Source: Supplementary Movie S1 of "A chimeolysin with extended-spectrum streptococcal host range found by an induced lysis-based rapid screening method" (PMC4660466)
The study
The authors build chimeric lysins, enzymes that digest bacterial cell walls, by joining domains from different proteins, and work on a way to express and screen them in Escherichia coli. One engineered protein, ClyN, fuses an E. coli lysozyme to a LysM domain from a lactococcal phage lysin.

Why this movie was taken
To watch living E. coli under the microscope after ClyN is switched on. The cells are BL21(DE3) carrying two plasmids: pBAD-egfp (EGFP, induced by L-arabinose) and pET-clyN (ClyN, induced by IPTG). They were grown with 0.2% L-arabinose, washed, and put in fresh medium with 1 mM IPTG between an LB-agar pad and a cover glass. Green is EGFP inside the cells. Single panel, time-lapse on a DeltaVision OMX V4; 20 frames, frame interval not stated. Scale bar 10 µm. No uninduced control is shown in this file.

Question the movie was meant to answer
What happens to the cells and their EGFP signal over time once ClyN expression is induced, and is it the same in every cell?

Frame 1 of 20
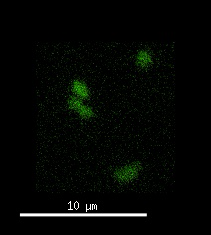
These E. coli each hold a pool of soluble EGFP, made earlier under arabinose, inside an inner membrane that is backed by a thin peptidoglycan wall. That wall resists turgor and keeps the cell a rod. IPTG now lets T7 RNA polymerase transcribe clyN. The ClyN lysozyme domain should cut peptidoglycan glycan strands, while its LysM domain probably helps it hold the wall. Its substrate lies in the periplasm, outside the inner membrane, so the enzyme must somehow cross that membrane to act. If the wall then fails, turgor should rupture the membrane and EGFP should escape. EGFP is stable, so a sudden loss from one cell would suggest lysis, whereas a slow fade shared by all cells could be bleaching or focal drift.

At this point the cells still retain EGFP: signal fills the bodies, with no distinct cloud of released protein around them. Two neighbours lie close together, one short and one about 2.5 µm long with a slight waist that may be a division site. A third, separate cell is a dimmer rod, and a fourth looks round, either a rod seen end-on or a cell already losing its shape. Brightness differs modestly between cells, probably from uneven expression or focus. Nothing here yet shows ClyN activity.

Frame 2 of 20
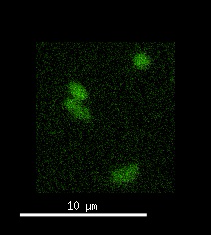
All four cells still hold their EGFP, so their inner membranes remain sealed to a protein of this size and their envelopes still bear turgor. If ClyN is accumulating, it has not yet cut enough peptidoglycan to burst any of them. That fits the steps still needed before lysis: transcription, translation, folding and access to the periplasm. The unknown frame interval means this delay can't be timed.

The cells all shift together by about 0.25 µm, which is drift of the pad rather than movement. The EGFP signal makes the longer neighbour look fuller at mid-length, but the companion transmitted-light movie of this same field (Movie S2) shows its shallow waist unchanged, so it is still plausibly a cell preparing to divide. The separate rod has a similar shallow waist there. The round cell stays compact and keeps its signal, so it shows no sign of failing.

The grainy background rises across the whole field without a halo around any cell, more like changed gain or display scaling than leaking EGFP.

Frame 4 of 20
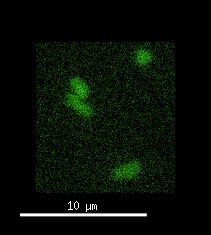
All four cells stay intact and keep their EGFP, so the inner membranes are still sealed and the peptidoglycan still carries turgor. ClyN may be accumulating in the cytoplasm, but wall cutting, if it has begun, hasn't reached the point of rupture. Lysis by wall damage is usually a threshold event: a cell can lose some glycan strands with little outward sign, then burst once a weak spot gives way. An unchanged EGFP pool therefore doesn't rule out early damage.

The EGFP outlines of the two neighbours look straighter and plumper, but this is not wall softening: in the transmitted-light movie of the same field (Movie S2) the longer one keeps its waist and the short one keeps its width. The longer one is already a few per cent longer there than at the start, a first hint of growth. The round cell and the separate rod hold their outlines, and all four move together by about 0.3 µm, as expected from continued drift.

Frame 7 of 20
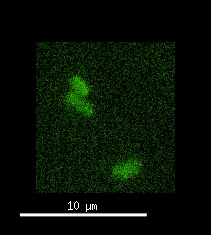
The round cell lyses, most likely: it loses its whole visible EGFP pool in one step, being present in frame 4, gone by frame 5 and not returning. If ClyN had cut enough peptidoglycan, turgor would tear the unsupported membrane and empty the cytoplasm almost at once. Free EGFP diffuses tens of µm² per second in water, so a burst would be diluted within seconds, which could explain why no cloud is caught and no EGFP above background stays behind. The other three cells keep their signal, which rules out bleaching or field-wide focus loss. In the transmitted-light movie of the same field (Movie S2) the cell's body also disappears at frame 5, leaving a few small specks where it lay. Such debris favours lysis in place over an intact cell floating away, though the cell sat close to the edge of the view.

The cell's steady outline up to frame 4 was therefore no guide to survival, as expected of a threshold failure. The two neighbours and the separate rod remain sealed, so the response is not synchronous. Differences in ClyN level, its access to the periplasm or wall strength probably set each cell's delay.

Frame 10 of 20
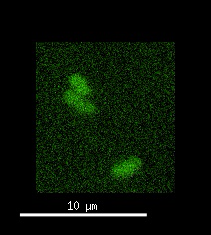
The three remaining cells keep their EGFP, and the two touching neighbours are growing. In the transmitted-light movie of the same field (Movie S2) the longer neighbour has stretched from about 2.9 µm at the start to 3.2 µm, edge to edge, and the short one has lengthened by roughly a tenth, with its width unchanged. Elongation at constant width needs turgor and an orderly wall, so these two are still building peptidoglycan faster than any ClyN is destroying it. The separate rod stays at about 2.9 µm, so it is sealed but not growing; ClyN production or wall damage might have stalled it, or it may never have been growing.

No cell shows a sudden loss or an obvious fade. A slow fade shared by all is harder to exclude, because the background has risen severalfold and display scaling may differ between frames. With arabinose washed out, little new EGFP should be made, so the signal is probably retained older protein.

The round cell does not reappear. If it lysed, any ClyN it released has not stopped its neighbours growing. In Gram-negative bacteria the outer membrane generally blocks endolysins from outside (PMC6629724), so each cell's fate probably depends on the ClyN it makes itself.

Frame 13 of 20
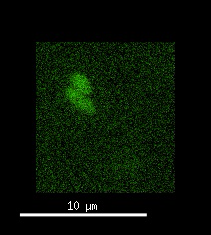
The separate rod's wall gives way at mid-cell and along one half, and the cell then empties, a sequence that fits ClyN-driven lysis. At frame 11 it is still bright and rod-shaped. At frame 12 it is broad and dimmer: in the transmitted-light movie of the same field (Movie S2) its waist is gone and one side has bulged outward by about 0.3 µm at mid-cell, while the other half keeps its width. Cut peptidoglycan would let turgor push the membrane out where the wall is weakest. EGFP per area falls by nearly a third at frame 12 while total signal falls by about a fifth, so dilution into a swollen volume and some early leakage probably both contribute.

By frame 13 the compact cell is gone, but it has not left. About a fifth of its EGFP signal remains over its former footprint, and transmitted light shows a pale, low-contrast ghost with a dark speck there. A ghost lying where the swollen cell was shows rupture in place rather than detachment, and makes lysis likelier for the round cell too. The swelling is a visible warning, but it is caught in only one frame.

The two neighbours keep their EGFP and keep growing, so bleaching and field-wide defocus can't explain the loss, and timing differs between cells.

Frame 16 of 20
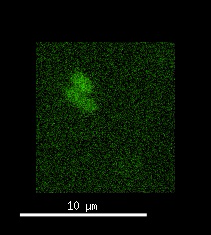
The separate rod persists as a ghost that has lost most of its cytoplasm but not its place. A faint EGFP signal, about 15% of what the rod held before it swelled, stays over the former cell at a similar level in frames 14, 15 and 16, and transmitted light of the same field (Movie S2) shows a pale outline with a dark speck there. Freely diffusing EGFP should disperse within seconds, so the remainder is probably trapped in the collapsed envelope or stuck to debris. The round cell left no such EGFP residue.

The two neighbours keep their EGFP, so their membranes remain sealed after both other cells have lysed or apparently done so. The longer one has reached about 3.4 µm in transmitted light, near 17% more than at the start, and neither has bulged. Their small changes in brightness and outline are focus or noise, because leaked EGFP would not return. Continued growth shows a working wall, so these two probably make less ClyN, or less of it reaches the periplasm, though the movie measures neither.

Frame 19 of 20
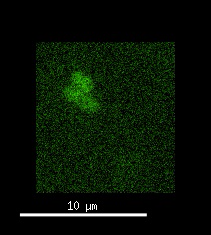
The two neighbours go on growing, so their membranes are sealed and their walls still work well after the other two cells were lost. In the transmitted-light movie of the same field (Movie S2) the longer rod reaches about 3.5 µm and the short cell is about a fifth longer than at the start, both at steady pace and with no bulge. They seem to merge in EGFP at frame 17, but their boundary stays distinct in transmitted light, so that is blur or noise. The longer rod keeps its shallow waist without separating into two. Sub-threshold wall damage remains possible, but it has not slowed elongation noticeably.

The ghost of the separate rod still holds a trace of EGFP in all three frames, at much the same level as before and matching the pale remnant seen in transmitted light. A steady residue that outlasts lysis is more likely protein caught in the envelope or in aggregated debris than cytoplasm still draining out.

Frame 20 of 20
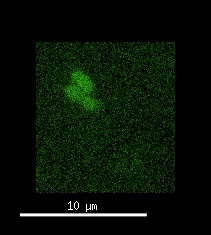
The two neighbours end the movie alive in the sense the frames can show: sealed, holding EGFP and still elongating. In transmitted light of the same field (Movie S2) the longer one has gone from about 2.9 to 3.55 µm, roughly a quarter longer, and the short one has gained about a fifth. Retained EGFP reports only a sealed membrane, whereas growth at constant width also argues for a wall that bears turgor. The ghost of the separate rod is still in place, with a faint EGFP residue just above background.

Two of four cells therefore lost their EGFP, abruptly and at different times, and two kept it. The separate rod did not lengthen before it lysed, while both survivors grew throughout, so the cells differed before either fate was visible. That pattern fits each cell crossing its own threshold of peptidoglycan damage, probably set by its ClyN level and ClyN's access to the wall. The survivors may be delayed, making little ClyN or resistant; the movie can't say which. Without an uninduced control, lysis of the separate rod is clear but ClyN as its cause remains the likeliest explanation, not a proven one.

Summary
Each E. coli holds soluble EGFP inside an inner membrane supported by a thin peptidoglycan wall. After IPTG induction, ClyN should cut this wall, provided it reaches the periplasm, until turgor ruptures the membrane and EGFP escapes. The frame interval is not given, so times are frame numbers only. The paper's Movie S2 shows the same field in transmitted light and is used here for cell outlines.

All four cells retain EGFP through frame 4. The round cell has lost its signal by frame 5, leaving only small specks in transmitted light. The separate rod keeps its shape and length through frame 11, bulges at mid-cell and along one half and dims at frame 12, and by frame 13 is a pale ghost holding about a fifth of its EGFP signal. The ghost and a faint EGFP residue stay in place to frame 20. The two touching neighbours keep EGFP and grow throughout, the longer one from about 2.9 to 3.55 µm, so their membranes are sealed and their walls still work. This staggered, abrupt loss fits each cell passing its own damage threshold, with ClyN-driven lysis the likeliest cause.

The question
The movie answers this partly. Cells do not respond alike: two of four lose EGFP abruptly, one between frames 4 and 5 and the other over frames 12 and 13, while two keep it and grow through frame 20. The survivors share the field with the lost cells, which argues against bleaching or field-wide defocus as the cause. Swelling followed by a ghost in the same place shows that the separate rod lysed. The round cell has no visible intermediate, but the specks it leaves favour lysis over detachment. A slow fade shared by all cells can't be excluded, because the background rises and display scaling may change between frames. With four cells and no uninduced control, the movie cannot prove that ClyN caused the losses or establish how often cells survive.

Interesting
1. The separate rod swells at its waist and along one half, while the other half keeps its width. This suggests a local weak zone near a possible division site, where new wall is made, rather than uniform softening. In E. coli treated with β-lactams, cells likewise bulge and swell before they burst (PMC8372035). Confidence is moderate for the local bulge, which is caught in one frame, and low for the reason. Faster imaging with a fluorescent D-amino acid and a membrane dye would test it, alongside a catalytically dead ClyN and osmotic support with sucrose.

2. The two survivors touch and both grow, by roughly a fifth to a quarter, while the separate rod does not lengthen before it lyses. Stalled growth may be an early sign of ClyN production or wall damage, and the survivors may be sisters sharing low ClyN or poor plasmid retention. Confidence is high for the growth difference and low for its cause. Tracking many lineages with a ClyN reporter, then replating survivors for plasmid markers, would distinguish these.

3. About 15% of the rod's EGFP signal stays on its ghost to the end without a clear decline. It may be caught in the collapsed envelope or in aggregates. Confidence is moderate that it is real, because its footprint matches the ghost, and low for where it is held. Membrane staining and photobleaching recovery on ghosts would test it.

